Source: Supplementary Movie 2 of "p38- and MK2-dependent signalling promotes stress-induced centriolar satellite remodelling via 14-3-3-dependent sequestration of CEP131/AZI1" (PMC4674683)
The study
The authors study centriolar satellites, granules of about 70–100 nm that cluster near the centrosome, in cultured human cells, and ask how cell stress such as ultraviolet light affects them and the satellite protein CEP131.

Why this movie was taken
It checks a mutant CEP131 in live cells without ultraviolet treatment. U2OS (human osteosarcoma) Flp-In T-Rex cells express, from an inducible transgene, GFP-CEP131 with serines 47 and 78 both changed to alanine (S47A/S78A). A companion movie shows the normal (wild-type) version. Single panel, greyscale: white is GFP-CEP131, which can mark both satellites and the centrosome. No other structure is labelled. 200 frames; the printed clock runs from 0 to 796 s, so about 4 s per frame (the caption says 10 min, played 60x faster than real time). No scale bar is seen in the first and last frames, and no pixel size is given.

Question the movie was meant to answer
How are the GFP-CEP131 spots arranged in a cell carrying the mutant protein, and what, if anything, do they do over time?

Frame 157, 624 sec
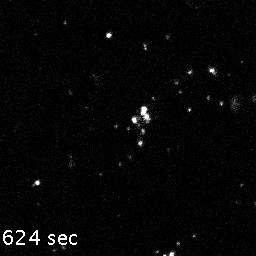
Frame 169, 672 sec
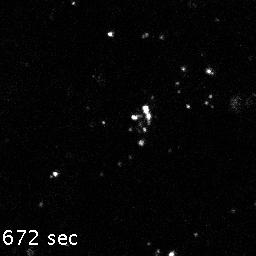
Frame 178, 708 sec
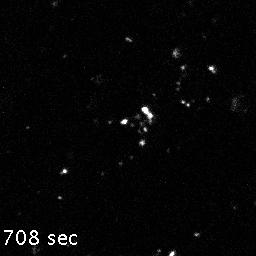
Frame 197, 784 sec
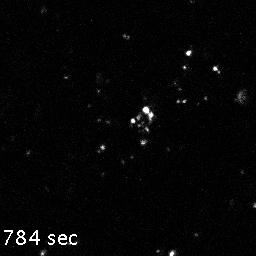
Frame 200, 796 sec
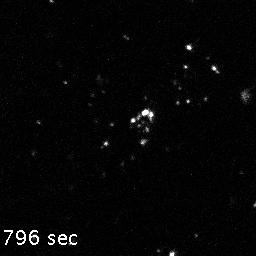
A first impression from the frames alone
A bright lobe leaves the core, opens into a two-part body, and returns to nearly the same place. Seen: the lobe sits at a fairly constant distance from the core for about 400 s, then jumps outward by 708 s. It appears as a bright spot with a smaller one attached around 724 s and leaves weak signal behind. It then steps back by 744 s to lie beside the core without joining it. Known from other work: separated centrioles can differ in mobility, and CEP131 can mark the centrosome as well as satellites. Inference: the lobe could be a roaming centriole with satellites attached, with the small partner as a further satellite or a centriole-associated body, or a large satellite aggregate on an elastic tether. The return to the old site is not explained by simple delivery and departure.

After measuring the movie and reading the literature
Bright centrosome-side granule darts out and returns
Once in one live cell, a large bright granule beside the centrosome shot outward, was seen to have two parts, and came back within about 40 seconds to a place near, but not exactly at, where it started; what moved it was not tested.

The movement is real, but it was seen once: in one mutant cell, in 1 of 82 tracks, and in none of 107 tracks in one wild-type cell. What drives it cannot be tested, because the movie has one colour, no drug and no scale.

For about 400 s a bright lobe of GFP-CEP131 sits about 13 pixels from the pericentrosomal core and barely moves. At frame 177 (704 s) it leaves. It covers 7.8 pixels in one 4 s step, slows, stops about 33 pixels out at 724-732 s, and is back beside the core by 744 s. Signal leaves the home site, appears outside and then returns. The core and a neighbouring spot stay still and no frames are spliced. While away, the body resolves into a bright and a dim part up to 4.9 pixels apart; it was already elongated before it left.

Three details of the first account change. The lobe settles 4.6 pixels from its old place. At least one of the two faint spots 'left behind' was there earlier. A second spot is seen near the core after the return, but its gain is only 58% of the partner's brightness, so a handover is not shown.

The likeliest cause, by inference, is two-way transport along a microtubule. The path out is nearly straight, and two of three return points lie within 0.6 pixels of it; the last is 2.7 off. Other spots make fast runs in and out in both movies. Several measurements do not help this reading. Only 19 of 29 fast runs were near-radial, not clearly above chance. A faint spot moving out nearby follows a different line. The outward run also slows as if loaded, although a wild-type spot running in slows too.

A tether is not required, and the missed return weakens it. A roaming centriole stays possible: GFP-CEP131 marks the centrosome in these lines, and centrioles can split and rejoin in U2OS cells.

The source paper says fusion, dissociation and step-wise transport toward the centrosome were seen in both movies; none of the figures opened for these lines plots tracks. Runs both ways, with fusion and splitting, are described for other satellite markers and two-way runs are suggested by the same laboratory in this line. What is left as new is one round trip.

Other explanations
1) Roaming centriole carrying satellites, about 15%. For: GFP-CEP131 marks the centrosome without PCM1 in these lines (Supplementary Fig. 7a); centrioles transiently split and rejoin in several lines including U2OS (PMC5918241). Against: no direct evidence; most CEP131 lobes in fixed cells overlap PCM1, so a lobe is more often satellite. Not testable here.
2) Aggregate on an elastic tether or pulled by the surrounding cytoplasm, about 14%. For: shrinking outward steps (7.8, 3.5, 2.1, 1.3); fast return; a PCM1-rootletin link exists as a docking candidate (PMC10901237); an NE spot also shifts a few pixels at f178-179, a coincidence I cannot rule out as shared motion. Against: misses the old site by 4.6 px; return steps (6.6, 4.5, 5.5) do not shrink; a wild-type spot running in slows the same way (75, 59, 50, 44, 42 px), so slowing is not diagnostic; core and south spot do not move.
3) A different particle, or focus change, about 5%. Against: tracked every frame, matched box fluxes. In favour of some focus change: the returned main part is dimmer.
4) Drift or splice, about 1%.

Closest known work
Nearest: PMC6776500 (opened). Same: satellites run toward or away from the centrosome with pauses, need microtubules for it, and fuse and split with each other and the centrosome. Different: GFP-CCDC66 in RPE1 and GFP-PCM1 in HeLa; no round trip of a large lobe in the parts read. Left as new: only this single round trip with a near, not exact, return.
PMC6070812 (opened): same lab and U2OS GFP-CEP131; 'localized exploration' and 'rapid step-wise translocation' probably towards or away from the centrosome. Wild type, 8 s frames.
PMC5918241 (opened): centrioles split and rejoin in interphase, including U2OS; centriole markers.
PMC10901237 (opened): satellites dock on intercentriolar fibres through PCM1-CROCC; no such tracking in the parts read.
PMC5219025 and PMC9597181 (opened): reviews, background.

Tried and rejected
Exact return to site: rejected, 4.6 px off. Partner set down near the core: flux falls short, 58%. Shared track with the faint western spot: rejected, about 8 px off line. Fast runs radial as a class: 19 of 29, not clearly above chance. Two other round-trip flags: one side shift, one link error. Drift, splice, bleaching: rejected. Particle swap: unlikely. Two-Gaussian fits before departure were unstable and some third components ran to bounds, so the partner's prior existence is unknown. Not possible here: nocodazole, centriole or PCM1 marker, physical speed.

